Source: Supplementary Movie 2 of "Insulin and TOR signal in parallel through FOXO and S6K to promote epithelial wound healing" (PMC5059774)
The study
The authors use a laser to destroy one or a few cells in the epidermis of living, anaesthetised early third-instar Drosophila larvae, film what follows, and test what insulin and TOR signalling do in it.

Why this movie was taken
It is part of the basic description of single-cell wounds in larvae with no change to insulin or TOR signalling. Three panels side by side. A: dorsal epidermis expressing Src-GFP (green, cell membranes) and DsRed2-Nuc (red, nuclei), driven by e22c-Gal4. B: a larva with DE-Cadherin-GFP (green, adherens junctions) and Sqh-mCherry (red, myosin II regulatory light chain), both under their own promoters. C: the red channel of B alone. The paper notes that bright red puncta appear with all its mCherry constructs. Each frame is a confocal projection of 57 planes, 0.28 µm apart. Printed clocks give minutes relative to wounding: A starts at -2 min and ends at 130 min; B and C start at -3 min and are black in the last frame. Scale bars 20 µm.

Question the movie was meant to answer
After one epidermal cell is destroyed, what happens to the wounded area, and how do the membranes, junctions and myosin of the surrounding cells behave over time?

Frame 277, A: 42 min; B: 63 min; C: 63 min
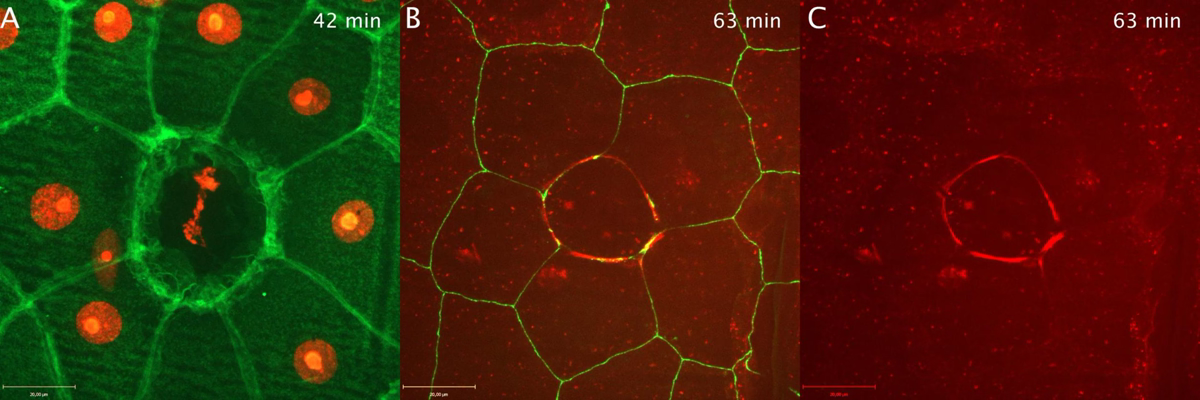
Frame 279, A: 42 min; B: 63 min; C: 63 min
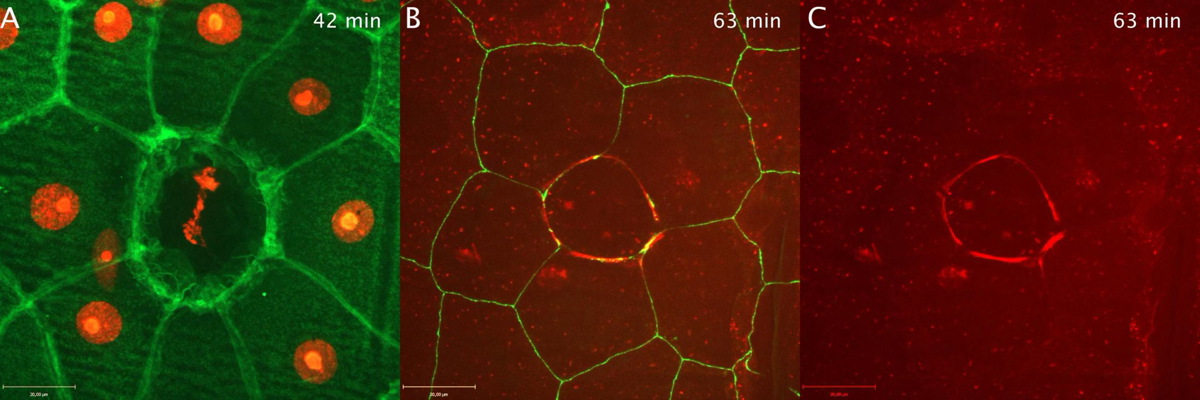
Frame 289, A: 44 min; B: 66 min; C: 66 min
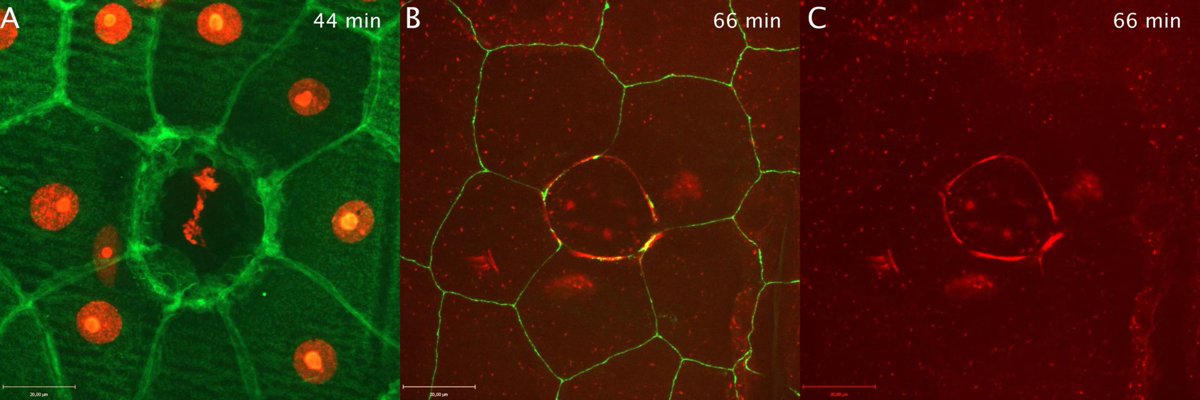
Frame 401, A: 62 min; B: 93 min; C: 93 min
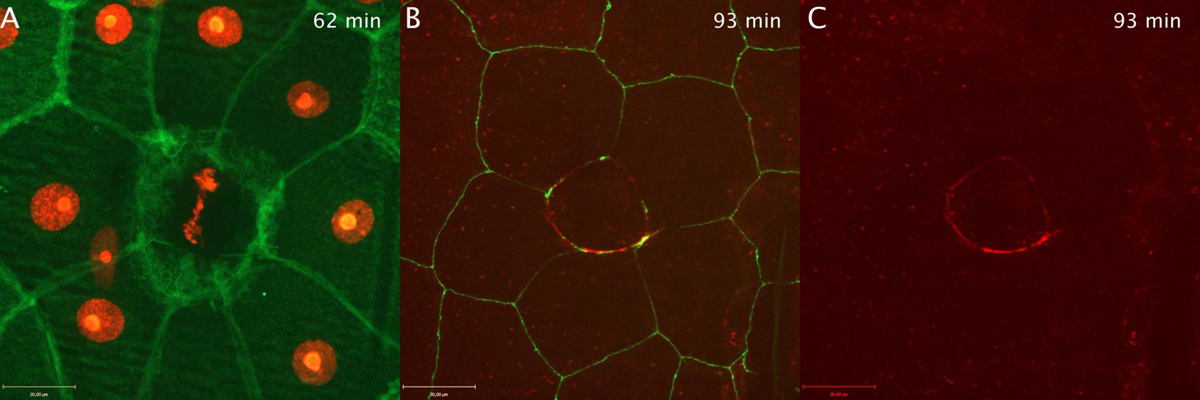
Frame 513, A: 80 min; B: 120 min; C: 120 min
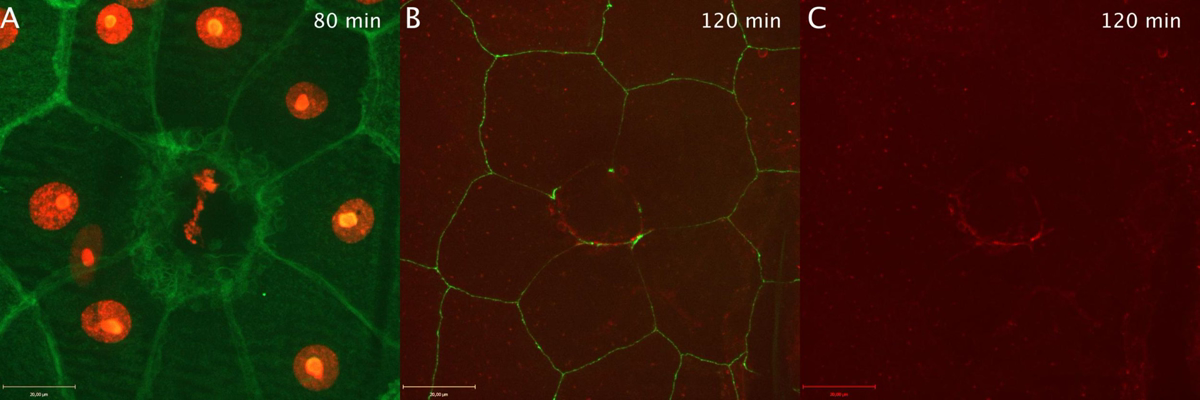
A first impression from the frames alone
Neighbours seem to close the wound in different ways, and the last dark pocket lies against the one that kept a compact edge. Seen: from about 46 to 68 min the left, top and bottom edges loosen into a broad lamellar mesh that advances. The right neighbour's edge stays a bright, compact, fairly straight band between two vertices and shortens, by roughly a third to a half by eye. The dark pocket that persists to 130 min lies directly inside this edge. Inference: a cell may either hold a contractile edge or loosen it to spread, so the slowest part of closure is set by one neighbour and not by the whole ring. The background describes no such difference between cells. Bleaching, a thinner sheet there or local debris could also leave a dark pocket.

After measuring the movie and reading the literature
One neighbour keeps a tight edge longer
In one wound where a single fly-larva skin cell was destroyed, one of seven neighbours kept a bright, tight, shortening edge longer than most others, but it had already spread a thin sheet, and the last dark spot beside it is no darker than parts of intact cells nearby, so it is probably covered.

The test that the proposed rule most needs came out against it, and others could not be run. If a persistent compact edge slows a cell's sheet, the relation should survive without the cell that suggested it. It does not: rank correlations fall from -0.4 to -0.8 (n=5) to between +0.2 and -0.6 (n=4). No movie here has membrane and myosin in one larva through closure; Suppl. Fig. 3B has both but stops at 9 min.

What is seen. After one epidermal cell is destroyed, seven neighbours form a bright Src-GFP ring and fill the gap with thin sheets. One of the seven, on the right, keeps the brightest edge: 3.2 times cytoplasm at 60 min against 1.6-2.3 in the others. It shortens about 40% between 14 and 54 min, the most of the seven, though the bottom edge loses about a third (hand-picked). By eye it frays last, at 75-85 min; upper right and left fray at about 44-56 min. The series is graded, and automatic edge width did not separate the right cell.

The claim that this cell does not spread is wrong. With dark-range contrast, sheet tongues lie inside its compact edge by 20-30 min. The front then slows while the edge moves up to it, so by 50-60 min the dark hole seems to touch the edge. It is among the slowest fronts at 60-80 min, which favours the reader.

The deepest area at 78-86 min is central, parted from the right edge by a fainter strip, and is filled by about 102 min. The remaining pocket is 0.89-0.97 of neighbour cytoplasm, against 0.66-0.75 for open bed earlier. Its margin over the bed depends on the fit (+7 or +2 grey levels), but one patch of intact left-neighbour cytoplasm is darker than the pocket in 10 of 10 late frames. Against this, the pocket is darker than the right cell's own cytoplasm. Coverage is probable, not proven. The authors score this wound closed by 118 min, with the patch visible in Fig. 1a.

In other movies, uneven loosening appears in 2 of 4. The last gap lies beside a compact edge in 1 of 4 at best, with debris; 1 speaks against; 2 are untestable. In panel C myosin persists longer in 2 of 6 sectors.

The paper describes ring plus basal lamellipodia and plots total area only. Mixed cable and crawling in one gap is known (PMC4510701). What is left is a variation in timing among seven cells of one wound. Its cause is untested.

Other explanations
(1) The reader's: the cell that holds a contractile edge limits closure; about 10%. For: strongest edge with slow front, 1 cell of 1 wound; rank correlation of edge peak with later advance is negative for all seven (-0.20 to -0.71) and without the two debris-spoiled sectors (n=5, -0.4 to -0.8). Against: without the right cell (n=4) +0.2, -0.6, -0.32, -0.11, -0.4; top is as slow with a moderate edge; windows hand-chosen; no tension or myosin in this larva. (2) Vertex crowding: the most shortened edge piles up Src-GFP, so brightness need not mean contractility; about 30% as contributor. (3) Curvature or edge length (PMC4510701): not measured; ring roughly circular; about 10%. (4) Debris blocks the sheet: debris is centre-left, not under the pocket; about 10%. (5) Focus, tilt or display: median grey falls 175 to 43; edge ratios are same-frame, but a thinner or tilted layer could darken pocket and left cytoplasm alike; about 15%. (6) Pocket truly open at 130 min: about 12%. Contributions overlap, so these need not sum to 100%.

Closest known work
Nearest opened: PMC4510701 (passages): within one gap the cable varies in intensity between cells and lamellipodia prefer places where it is weaker, in vitro, and similar curvature dependence in pupal notum. Same: mixed modes at one wound. Differs: set by curvature; not larval single-cell wounds. PMC5735930 (passages): Clytia marginal cells choose cable or lamellipodia, switched by basement-membrane damage. PMC6352908 (passages): larval review; cable discontinuous after pinch wounds, continuous after laser wounds (citing this paper). PMC479041, PMC6826034, PMC12527913: abstracts in search only. PMC3585516 could not be opened. Left as new: only the per-neighbour timing (7 cells, 1 wound) in this tissue.

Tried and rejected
Full width at half maximum as compactness: noisy after 70 min and does not single out the right cell; automatic 'last time above half-max' failed for top, upper right, lower left and gave 78 min for both right and lower right. 0.35-threshold front: a faint patch near (235, 215) and debris give spurious values (right r=24 at 30-40 min). Bed calibration: two fits disagree (+7.2 against +2.3 grey), so replaced by same-frame intact cytoplasm. Rank correlation: fails leave-one-out. S10: A compact ring, stays open; B uniform fuzzy rim, closes near centre. S9: burn scars dominate. S4: mesh-rich lower-right side stays bright, gap closes centre-left; no compact-edge rule. Folder numbers: other2 = S10 movie, other4 = S1, other1 = S9, other7 = S4.

